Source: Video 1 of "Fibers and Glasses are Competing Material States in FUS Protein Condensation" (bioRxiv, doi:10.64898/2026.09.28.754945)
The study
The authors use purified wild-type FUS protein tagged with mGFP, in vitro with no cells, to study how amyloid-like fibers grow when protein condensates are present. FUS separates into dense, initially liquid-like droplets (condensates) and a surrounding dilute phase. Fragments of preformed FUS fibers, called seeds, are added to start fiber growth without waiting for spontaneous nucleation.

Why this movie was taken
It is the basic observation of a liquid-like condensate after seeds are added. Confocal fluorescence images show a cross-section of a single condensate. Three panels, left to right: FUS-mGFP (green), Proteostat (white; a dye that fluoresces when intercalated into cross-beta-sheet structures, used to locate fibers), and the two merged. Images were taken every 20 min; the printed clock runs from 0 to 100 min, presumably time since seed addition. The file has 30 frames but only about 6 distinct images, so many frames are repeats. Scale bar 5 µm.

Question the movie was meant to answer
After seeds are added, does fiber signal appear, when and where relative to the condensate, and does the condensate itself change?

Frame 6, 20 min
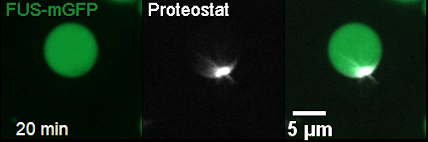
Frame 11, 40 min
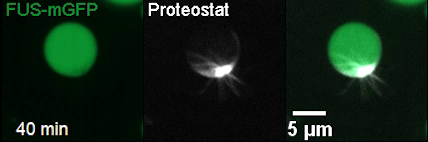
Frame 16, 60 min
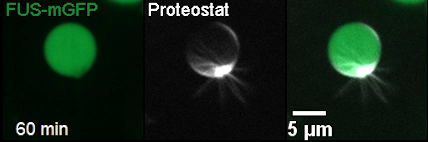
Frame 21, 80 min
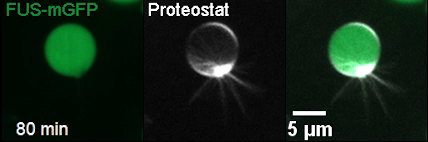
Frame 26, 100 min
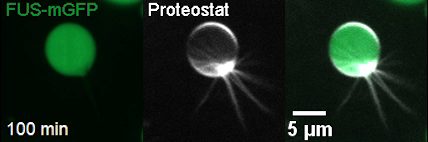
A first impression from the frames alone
Rim fiber signal is strongest far from the core and weak on the connecting flank. Seen: a thin rim signal at 40 min becomes a bright arc at 60 min that passes the far pole by 80-100 min, while the flank between core and arc stays dimmer. Simple creeping from the core should leave the oldest, proximal rim brightest. Inference: interior fibers may cross the droplet, meet the far interface and bend along it under interfacial tension. Alternatively, surface-bound fibers following great circles from one origin would spread apart on the flanks and reconverge toward the antipode. The arc peak lies to one side of the exact antipode, so refocusing would have to be incomplete or lopsided. Surface-promoted secondary nucleation is also possible.

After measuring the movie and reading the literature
Lopsided far-side fiber arc, partly a viewing effect
In one filmed FUS droplet, amyloid fibers creep round the surface from a single seed and end up brightest on the far side with a dim gap on one flank; fiber direction in the image may explain part of this contrast, but not all of it, and most other droplets examined do not show it.

Fiber seeds land on FUS droplets and an amyloid shell then covers the surface. The first reader noticed that in this droplet the shell is brightest far from the seed and dim on the flank between. That is real in 1 of 1 droplet here: between 40 and 100 min the arc rises from 25 to 243 grey levels and the flank minimum from 17 to 38. Repeated frames, drift and bleaching do not make it. It holds on one flank only; the other fades smoothly from the core.

What counts against any broader claim comes first. An automated profile of seven other droplets found the far side brighter than both flanks in 0 of 7. A manual fit to one of them, a fused doublet in Movie 5, does show a dim flank and bright far cap. No rotation or polarization test and no stack of this droplet are available, so the cause is untested.

The proposed mechanisms fare badly. Refocusing predicts a peak at the opposite pole, but at 60 min the pole is empty while 110 degrees is bright. Visible interior streaks end on the left rim, where no arc forms. Instead, a faint rim joins core and arc at 40 min, and the front then moves one way past the pole (threshold dependent), which looks like surface creeping, as drawn in Fig 1b.

Why the older stretch stays dim is only partly explained. In Movie 5, Proteostat along single free fibers changes 2.2- to 4.3-fold with direction, brightest near 149-161 degrees; GFP fibers round a glass bead vary only 1.08-1.10-fold. The main rim has a two-fold pattern with nearly the same axis, 158-168 degrees. Aligned amyloid dyes are known to behave so for ThT. But correcting for the effect leaves an arc/flank ratio of 1.4-3.0 at 100 min, and the flank gained 10 units over the interior while the arc gained 183. Movie 6 fibers give no consistent axis, free fibers in the main movie do not rank by direction, and Movie 2's rim does not fit. So orientation may contribute; it is not enough. Uneven fiber amount or fibers outside the plane must add to it.

The paper plots the taller far peak in Fig 1d without comment. Amyloid shells on FUS droplets are known. What is left is one lopsided shell and a caution that Proteostat brightness may depend on fiber direction.

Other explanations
(a) Truly faster fiber gain far from the seed: 25%. For: residual after orientation correction and 10 against 183 units gained. Against: smooth decline on the other flank; far side exceeds both flanks in 0 of 7 other droplets.
(b) Fibers leave the optical plane on the flank: 15% as main cause. For: single section; discrete surface bundles in Movie 2. Against: the hand-fitted Movie 5 droplet keeps a dim flank in a maximum projection, one case.
(c) Separate focus under the arc: 4%. No compact spot and a faint continuous rim at 40 min; several seeds on one droplet do occur.
(d) Great-circle refocusing: 3%. Predicts equal signal at 60 and 120 deg and a peak at 180; at 60 min nothing at 170. Note that by 100 min 150-170 deg is bright too (231, 215).
(e) Interior fibers crossing and bending: 3%. Visible streaks reach the left rim near -100 deg, where no arc forms; none is resolved to the arc.
(f) Supply from the neighboring droplet at upper right, the side where the arc starts: not testable with one droplet.
(g) Drift, bleaching, repeats, saturation: not the cause; center moves under 3 px, asymmetry precedes saturation.

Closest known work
PMC11288893 (opened): aged FUS droplets gain a solid beta-sheet surface shell; same protein and place, but unseeded, days to months, no angular profile from a seed. Nearest overall. PMC10533390 (opened): ThT-positive rim precedes starbursts in hnRNPA1 condensates; unseeded. PMC5624930 (opened): ThT molecules align along amyloid fibrils, so polarized signal depends on fibril direction; same principle as my optical explanation, but another dye and polarization-split detection. PMC11009352 (opened): actin shells and rings in VASP droplets; different filament. PMC11230912, PMC10431715 (abstracts only). Left as new: the one-way advancing, lopsided shell from one seed in one droplet, and the direction dependence of Proteostat in one movie. No paper on either was found in seven searches.

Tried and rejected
Orientation as the sole cause: rejected by growth increments and by the residual after correction. Far-side brightening as a general rule: 0 of 7 other droplets. Antipodal refocusing and interior crossing. Drift, bleaching, repeats. Movie 2 as a clean replicate: starts at 160 min with several foci. Limits of a check: centroids of merged droplets, wide angular windows, projected images, so it can miss a narrow cap.

